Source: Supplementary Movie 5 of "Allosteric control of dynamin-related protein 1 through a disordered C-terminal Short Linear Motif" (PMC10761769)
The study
The authors work on dynamin-related protein 1 (Drp1), a GTPase that acts in mitochondrial and peroxisomal division, and on a short disordered stretch at its C-terminal end. They use purified proteins, artificial membranes and cultured cells. One partner protein that binds this stretch is GIPC-1.

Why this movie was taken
It is a cell-free test of wild-type Drp1 together with GIPC-1. The proteins were premixed (0.5 µM each) and perfused, with 1 mM GTP, into a microfluidic chamber holding lipid nanotubes freely suspended between micropillars. The membrane contains PC, PE, cardiolipin and 0.5 mol% of the fluorescent lipid RhPE. The single grey panel shows RhPE fluorescence, so it reports membrane; the proteins are not labelled. Background was subtracted. The printed clock runs from 0.0 to 342.4 s (about 0.4 s per file frame, though about half the frames appear to be repeats). Scale bar 3 µm. When the proteins arrive relative to the clock is not stated.

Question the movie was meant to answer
What happens, if anything, to the nanotube membrane over time when wild-type Drp1 and GIPC-1 are added together with GTP?

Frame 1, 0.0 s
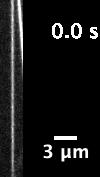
The system is a stripped-down version of mitochondrial division: a cardiolipin-containing membrane tube stands in for a narrowed mitochondrial neck, and Drp1 is the candidate machine for squeezing or cutting it. From other work, Drp1 binds cardiolipin, polymerises into helical collars around tubes, and uses GTP hydrolysis to constrict the membrane; whether it completes the cut alone depends on conditions such as tube radius, tension and composition. GIPC-1 binds Drp1's disordered C-terminal stretch, so the experiment asks whether that partner changes what Drp1 can do to the membrane. No cellular adaptors or actin are supplied.

Because RhPE marks lipid, its intensity along a tube scales with membrane per unit length, and so with radius when the tube is too thin to resolve. Local constriction should appear as a dim stretch, with lipid perhaps displaced into brighter neighbouring regions; fission would appear as a gap, probably with retracting ends.

At present the main nanotube is intact and taut, running straight and unbroken for over 20 µm with nearly even RhPE signal, so no clear constriction is visible. A brighter neighbour, probably wider or a bundle of tubes, runs obliquely out of the cropped view. Unlabelled Drp1 could already be bound, so this frame cannot establish a protein-free baseline.

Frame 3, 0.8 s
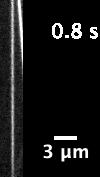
The nanotube did not visibly respond over these 0.8 s: it stays continuous, taut and straight, its RhPE signal is still nearly even along its length, and the brighter neighbouring tube holds its place. Small differences in graininess along the tube are no larger than frame-to-frame noise, so they do not count as constriction.

This is too short an interval to judge Drp1 activity. In other work, Drp1 collars typically take seconds to minutes to nucleate and grow on cardiolipin membranes before GTP-driven constriction shows. The protein could be absent, still assembling, or bound without yet narrowing the tube enough to dim it, and membrane fluorescence alone cannot separate these. What the pair of frames does offer is a sense of the short-term stability of the lipid signal, against which a later persistent dim stretch or gap would stand out.

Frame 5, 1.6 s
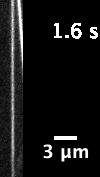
The nanotube again shows no response: its membrane runs unbroken and straight, with RhPE signal nearly even from end to end, and the brighter neighbouring tube is unchanged. The faint grainy variation along the tube differs mostly from frame to frame, and any part of it that repeats is too weak to count as evidence of a Drp1 collar holding one stretch of membrane narrow.

The tube's straightness suggests it is still under tension between its supports, and its steady signal means no measurable net loss or redistribution of lipid over these 1.6 s. That rules out a rapid cut within this stretch so far, but says nothing about whether Drp1 and GIPC-1 have reached the membrane or begun to assemble there, since a sparse or non-constricting coat would leave the lipid signal unaltered.

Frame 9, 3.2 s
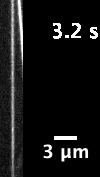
[clock 3.2 s] The nanotube membrane still shows no response: between 1.6 and 3.2 s it stays continuous, straight and close to uniform in RhPE signal, and the brighter neighbouring tube keeps its position and brightness. A slightly brighter speck in the lower part of the main tube stands out only in the latest image, so it is within the flicker and is not evidence of lipid pushed aside by a constricting collar.

The system therefore remains in a stable mechanical state, with the tube held between its supports and no detectable narrowing, widening or break in this stretch. If Drp1 and GIPC-1 are already on the membrane, they are probably too sparse, or not yet organised enough, to alter the tube's radius measurably; equally, they may not have arrived. Nothing here separates those possibilities or tells us what GIPC-1 contributes.

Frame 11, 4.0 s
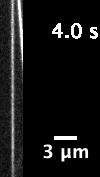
[clock 4.0 s] The nanotube did not visibly respond between 3.2 and 4.0 s: its membrane stays continuous and straight, the RhPE signal is still close to even along its length, and the brighter neighbouring tube is unchanged. The brighter speck noted low on the main tube at 3.2 s no longer stands out, which supports reading it as flicker rather than lipid displaced by a Drp1 collar.

Over the first 4 s, then, no stretch of this tube has narrowed enough to dim persistently, and none has been cut. That fits protein that has not yet arrived, or Drp1 still below the coverage needed for constriction, and it leaves GIPC-1's effect untested so far.

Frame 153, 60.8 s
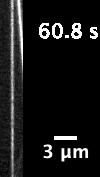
The nanotube has begun to be remodelled without being cut: over the first minute several short dim spots appear along it and stay at nearly the same places. The first, a little above mid-length, emerges by roughly 20–30 s, and others follow below it by about 40–60 s. By now the RhPE signal at these spots is about 10–18% below that of the adjoining membrane. They are hard to see in any single frame but recur at the same sites over many frames, so they are not flicker. The total lipid signal in this stretch has not fallen, so membrane is being rearranged locally rather than lost.

Small, separate, fixed dim spots are what short Drp1 collars narrowing the tube would produce, and in the paper's Drp1-only movie similar spots also form over about the first minute. Probably, then, Drp1 is present and has nucleated at several sites, although the protein is unseen and its arrival time is unknown. The tube stays straight and continuous, and the brighter neighbouring tube shows no clear change.

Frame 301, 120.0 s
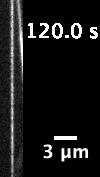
The main nanotube is being narrowed further at its existing sites: the dim spots that formed in the first minute have persisted, drifted by less than a micrometre, and deepened to about 20–25% below the adjoining membrane. The membrane between them stays bright and the tube is continuous and taut, so this looks like small Drp1 collars tightening or lengthening slowly without cutting.

The neighbour changes abruptly. Until about 117.6 s its RhPE signal was strong along the whole visible length. A sharp edge then sweeps down it, covering nearly 4 µm in about a second and then slowing below 1 µm/s, and the membrane behind it has lost at least a third of its signal. The dim part remains continuous, so this is a loss of membrane per unit length without a visible cut through the whole structure.

The edge starts too fast for ordinary collar growth. Probably one tube of a bundle has broken and is retracting, possibly after Drp1 acted outside the cropped view; rapid lipid flow or a tension change could also contribute. Unlabelled protein leaves the cause, and GIPC-1's part, open.

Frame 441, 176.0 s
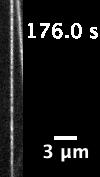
The main nanotube now carries a stable set of constrictions. Several short dim spots have held their places since the second minute, the deepest, just below mid-length, about 30% below the adjoining membrane and others about 15–25% below. The tube is still taut and uncut after almost three minutes. The blurred signal understates how narrow each spot may be, but Drp1 constriction has evidently not led to a cut here: fission is a separate, slower step, or the collars are too short or too weakly coupled to complete it.

The neighbouring membrane has settled into a thinner state. The edge that began near 118 s slowed to about 0.2 µm/s and left the visible stretch by about 138 s, and the tube behind it has remained continuous at a lower, fairly even RhPE signal. A sharp, slowing front that leaves a uniform, surviving tube fits one member of a bundle retracting while its partner remains. A spreading coat or lipid draining toward a reservoir is not excluded. Whether Drp1 triggered it remains a guess, because the origin was not visible here.

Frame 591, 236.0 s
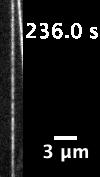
The main nanotube remains constricted at the same sites, and the narrowing has deepened slightly. Just below mid-length two dim spots lie about 2 µm apart, now roughly 32% and 25% below the adjoining membrane, with further spots above and below them. These sites trace back continuously to the first minutes, which fits long-lived Drp1 collars that GTP turnover has not dismantled. No spot has become a gap, so constriction has not led to fission. The protein itself is still unseen.

The neighbouring membrane is brighter and sharper than at 176.0 s, by about 15% in total signal, while the main tube is somewhat fainter and softer in its upper part. A small change in tube height relative to focus, or some lipid flowing back, could explain this; the neighbour remains well below its signal before 118 s, so its loss has not been reversed. From about 190–200 s the neighbour also develops short dim spots of its own, which creep steadily upward along it. That suggests it too is being constricted, with its membrane or collars moving along. GIPC-1's contribution remains unresolved.

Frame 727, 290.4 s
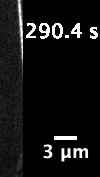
The main nanotube has broken and retracted. It is intact at 266.4 s, is caught collapsing at 267.2 s, and is gone by 268.0 s, with no RhPE signal returning through 290.4 s. In the one intermediate image its lower end has fallen to about a third of its previous signal and its middle to about half, while lipid swells into a bright, diffuse mass at the upper end. The membrane therefore probably recoiled toward the upper support, clearing at least 23 µm in under 2 s, as expected for a cut tube under tension. Bleaching or defocus cannot explain this, because the neighbouring tube stays bright.

The gradient suggests that the break lay near or beyond the lower end of the view, rather than at the deepest dim spots just below mid-length, which had reached about 30–38% below the adjoining membrane. The exact site is unseen, and rupture or detachment from a support remains possible. Even so, minutes of progressive constriction followed by abrupt loss make Drp1-driven fission the likeliest reading. In the paper's Drp1-only movie the tube becomes beaded but stays uncut through 389.6 s, so the break is consistent with GIPC-1 promoting fission, though one tube per condition cannot establish it.

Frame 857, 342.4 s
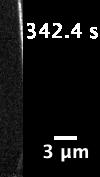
The main nanotube stays absent between 290.4 and 342.4 s, which supports a permanent break rather than a brief shift out of focus. A faint, diffuse patch near the lower end was already there while the tube was intact, so it is out-of-focus membrane and not a retracted end.

The neighbour is still continuous where it crosses the view, but it is not inert: its short dim spots persist, more have appeared, and they all creep upward at about 0.04 µm/s. Probably Drp1 is constricting this tube too, while lipid flow or movement of the tube carries the collars along. Its survival so far could reflect a larger radius, since Drp1 alone cuts narrow tubes more readily and fails above about 250 nm [PMC6286342]. After 118 s, however, its lipid signal was only modestly above the main tube's, so chance or later collar formation could equally explain it.

Overall, one taut tube was constricted at many sites for about four minutes and then broke within two seconds. Fission with Drp1 and GIPC-1 present is likely, and the Drp1-only tube in the paper's companion movie stayed uncut, but replicates are needed to credit GIPC-1.

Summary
A cardiolipin-containing nanotube held under tension stands in for a narrowed mitochondrial neck. In other work, Drp1 assembles into collars on such membrane and uses GTP hydrolysis to constrict it; GIPC-1 binds Drp1's disordered C-terminal stretch and could change that activity. RhPE reports only lipid, so protein binding is inferred.

The main tube is nearly even at first. Short dim spots emerge by about 20–60 s, stay at nearly the same places, and deepen from roughly 10–18% below the adjoining membrane at one minute to about 30–38% at the deepest sites after four minutes. These are probably small Drp1 collars. The tube is intact at 266.4 s, collapsing at 267.2 s and gone at 268.0 s, and it never returns.

The neighbouring membrane loses at least a third of its signal behind a sharp edge that starts near 118 s and leaves the view by about 138 s. It recovers only slightly, develops upward-creeping dim spots from about 190–200 s, and survives to the end.

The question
With wild-type Drp1, GIPC-1 and GTP, the nanotube is first constricted at several separate sites for minutes and is then lost abruptly between 266.4 and 268.0 s, most likely by fission. At 267.2 s its lower part has faded most and lipid is massed at its upper end, which fits a break near or beyond the lower end of the view and recoil toward the upper support. The cut itself is not resolved, so rupture or detachment is not excluded.

In the paper's Drp1-only movie, the tube becomes beaded but remains uncut through 389.6 s. The comparison is consistent with GIPC-1 helping Drp1 go from constriction to fission, but rests on one tube each. In the paper's movies of three C-terminal variants without GIPC-1, the tubes were lost within 40 s on their clocks. Because protein arrival is not stated, none of these is a reaction time. GIPC-1-only and no-GTP controls are also missing.

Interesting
First, constriction and loss are separated by minutes, and the break seems not to lie at the deepest visible constrictions. Fission may depend on something other than constriction depth, such as a collar edge: other work found Drp1 cuts mostly between scaffold and bare membrane [PMC6286342]. Confidence in the site is low. Labelled Drp1 and GIPC-1, imaged faster over the whole tube, would show where the cut falls.

Second, the neighbour's dimming edge covered nearly 4 µm in about a second, then slowed to about 0.2 µm/s. One tube of a bundle retracting along its partner would fit, since the signal never returned to its earlier level. Confidence in the cause is low. A wider view with z-stacks would test it.

Third, the neighbour also became constricted yet survived. A larger radius could protect it, but after its loss it was only modestly brighter than the main tube. Calibrated radii and survival times for many tubes would tell radius from chance.

